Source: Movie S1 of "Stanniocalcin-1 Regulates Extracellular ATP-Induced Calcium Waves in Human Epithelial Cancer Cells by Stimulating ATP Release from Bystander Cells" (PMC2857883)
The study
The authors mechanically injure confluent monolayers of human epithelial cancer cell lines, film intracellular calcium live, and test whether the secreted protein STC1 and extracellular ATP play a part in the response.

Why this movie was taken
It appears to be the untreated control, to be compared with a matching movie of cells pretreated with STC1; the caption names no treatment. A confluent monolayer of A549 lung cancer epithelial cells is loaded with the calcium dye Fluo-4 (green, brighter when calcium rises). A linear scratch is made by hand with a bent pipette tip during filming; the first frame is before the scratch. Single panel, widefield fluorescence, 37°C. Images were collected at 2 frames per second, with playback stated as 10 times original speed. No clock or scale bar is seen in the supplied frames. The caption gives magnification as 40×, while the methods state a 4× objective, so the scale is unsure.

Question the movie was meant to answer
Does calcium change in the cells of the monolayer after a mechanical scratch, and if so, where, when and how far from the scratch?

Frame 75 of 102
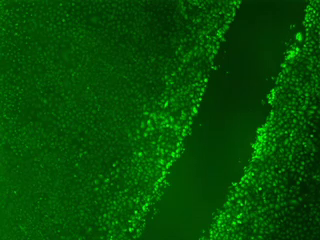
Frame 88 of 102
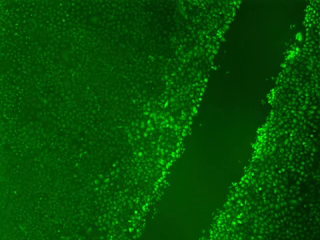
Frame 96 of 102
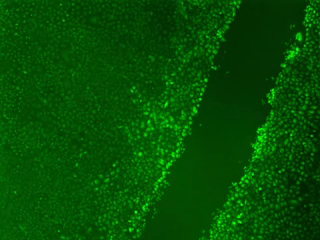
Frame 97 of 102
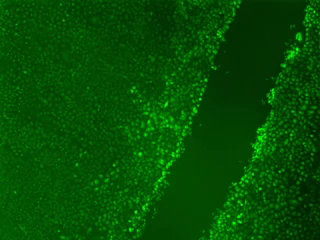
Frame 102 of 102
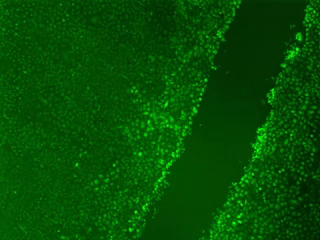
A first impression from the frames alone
A small cluster of distant cells fires late and strongly, past neighbours that stay dim. Seen: cells dim through most of the movie become clearly bright by frames 96-97 and stay bright to the end, while cells around them, some nearer the wound, remain dim. The notes record three cells starting about a second apart. Knowledge: a messenger thinned by diffusion should give weaker and more graded responses with distance. Inference: strong, sequential, clustered firing at the far fringe suggests a local event, such as gap-junction relay, secondary ATP release by one cell, or a clone with high P2Y or IP3-receptor sensitivity. A passive decaying wave would not predict relay, and neighbouring cells sharing high sensitivity would be a heritable or spatially patterned property of the monolayer.

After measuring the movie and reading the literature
Three far cells join the slowing wave late
After a scratch, three touching lung cancer cells far from the wound light up strongly about 34-36 seconds later, within the late range of the slowing calcium front, so their lateness and strength do not by themselves call for a relay, though what makes these cells and not their neighbours respond is untested.

The tests that would settle cause, such as apyrase after the main wave or uniform ATP over the same field, cannot be run on this film. Mechanism is therefore untested.

What is seen is secure. All three cells stay dim for most of the film and then climb smoothly to about twice baseline, with half-rise at frames 92.7, 94.0 and 96.4. A video keyframe falls at 96/97, but the rise begins several frames earlier. Ten of 14 other cells around them stay dim. The trio is the end of a short trail of cells that lit up a few seconds before it.

What fails is the step from "late, strong and far" to "needs a local event". On this margin onset grows with distance along a slowing curve, though loosely. Fitted without the trio, its three cells are 5 to 12 frames late, inside the 10-frame scatter of 18 other far responders for two cells and near its edge for the third. Four other cells at the same distance fired at frames 85-93. So the trio belongs to the late edge of the front, although all three lean late.

Strength is not special either. Response size hardly declines with distance; the fraction responding does, from 98% of 66 cells at 30-40 pixels to 7% of 59 at 70-80. Unequal thresholds would do this. The paper's own Figure 3B shows A549 cells given injury medium rising about twofold with staggered onsets, one of ten hardly at all. Scratched urothelial sheets show the same mix.

One part of the first reader's idea survives, narrowly. On this margin, adjacent cells switch on together more often than matched shuffles: 61 pairs against 43 among 138 responders. Simulated independent cells with realistic blur gave a ratio of 1.05, against 1.41 observed. But the opposite margin of the same movie shows nothing (51 against 47, p=0.21), PC3 shows nothing clear, the far-zone timing excess alone is not significant (p=0.14), and no correlation remains after a smooth local onset surface is removed. STC1-treated A549 shows an excess, not corrected for bleed.

The paper plots only mean front distance, and its figure of what appears to be this film stops at 30 s. Apyrase shortens the wave and a gap-junction blocker is reported not to affect it.

Verdict: observation confirmed; relay not needed and not excluded; patchy sensitivity plausible but unproven.

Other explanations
Percentages overlap.
1. Local relay or secondary ATP release (about 15%). For: on this margin 61 co-onset pairs vs 43 expected (138 responders), only at spacings under 6.5 px; a render of independent cells with image blur gave ratio 1.05 (range 0.75-1.34, 12 runs) at spot width 1.3 px against 1.41 observed, so bleed alone explains little. C is nearest the wound of the three yet last. Late triplet rare in shuffles (p 0.02-0.06), but picked after seeing it. Against: opposite margin 51 vs 47, p=0.21; far-zone timing-only 11 vs 8.8, p=0.14; no neighbour correlation after removing a local onset surface. Of 14 other strong cells beyond 60 px, 12 had detected neighbours, and 4 of those 12 had none responding (one, at 177 px, lies off the wave).
2. Sensitive or dye-rich patch, clone included (about 15%). For: far responders cluster (join count 33 vs 24-26, p 0.004-0.02). Trio pre-scratch signal 91, 92, 96 vs 83-93 in the 10 dim cells. Against: overlapping ranges; no uniform ATP map; heritability untestable in one movie.
3. Uneven ATP flow from a manual scratch (about 10%). Could form tongues; not testable.
4. Gap-junction relay (about 3%). Paper states glycyrrhetinic acid did not affect the wave (Fig S1), shown only at whole-wave scale with no blocker-efficacy control seen.
5. Video artefact (under 3%). Rise precedes keyframe.

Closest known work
Nearest: PMC4387530 (opened): scratch-wounded human urothelial sheets, single-cell calcium; wide mix of large and absent responses at all distances, later peaks beyond about 150 um, about 10% weak responders to uniform ATP. Same: mixed response and delay. Differs: cell type; no neighbour co-onset test in the passages read.
PMC5640625 (opened): astrocytes; distal slow spread by extracellular ATP; sensor-cell amplitude in the distal region does not fall with distance. Its authors infer continuous ATP release, not a diluting one-off pulse. Differs: astrocytes.
PMC5982755 (opened in passages): breast-cell scratch calcium, sub-populations, wave distance; no cluster analysis seen.
PMC12366724 (opened in passages): ATP heterogeneity and coupling in patterned neuronal cells.
PMC2857883: source, opened; Fig 3B closest for A549.
PMC5317010 (not opened, abstract only): calcium spikes confined to neighbouring cells in fly discs.
Left as new: only the weak one-cell-range co-onset on one A549 margin.

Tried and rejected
Keyframe artefact (rise starts earlier). Amplitude as evidence of relay (far responders generally strong). First distance fit included the trio (z 0.54, 0.34, 1.22), partly circular, replaced by the leave-out fit. Residual-onset correlation: p=0.014 with wide strata, p=0.137 with 40 px strata, none after a local surface. Linear and diffusive fronts nearly tie (rms 7.9 vs 7.7 px), so shape does not prove diffusion. Bleed as sole cause of co-onset (wider spots of 2.3 px gave 1.14, up to 1.33). The earlier statement that cell (76,164) fires alone was dropped: it has no detected neighbour. S2 bar label is unreadable, so distances stay in pixels.

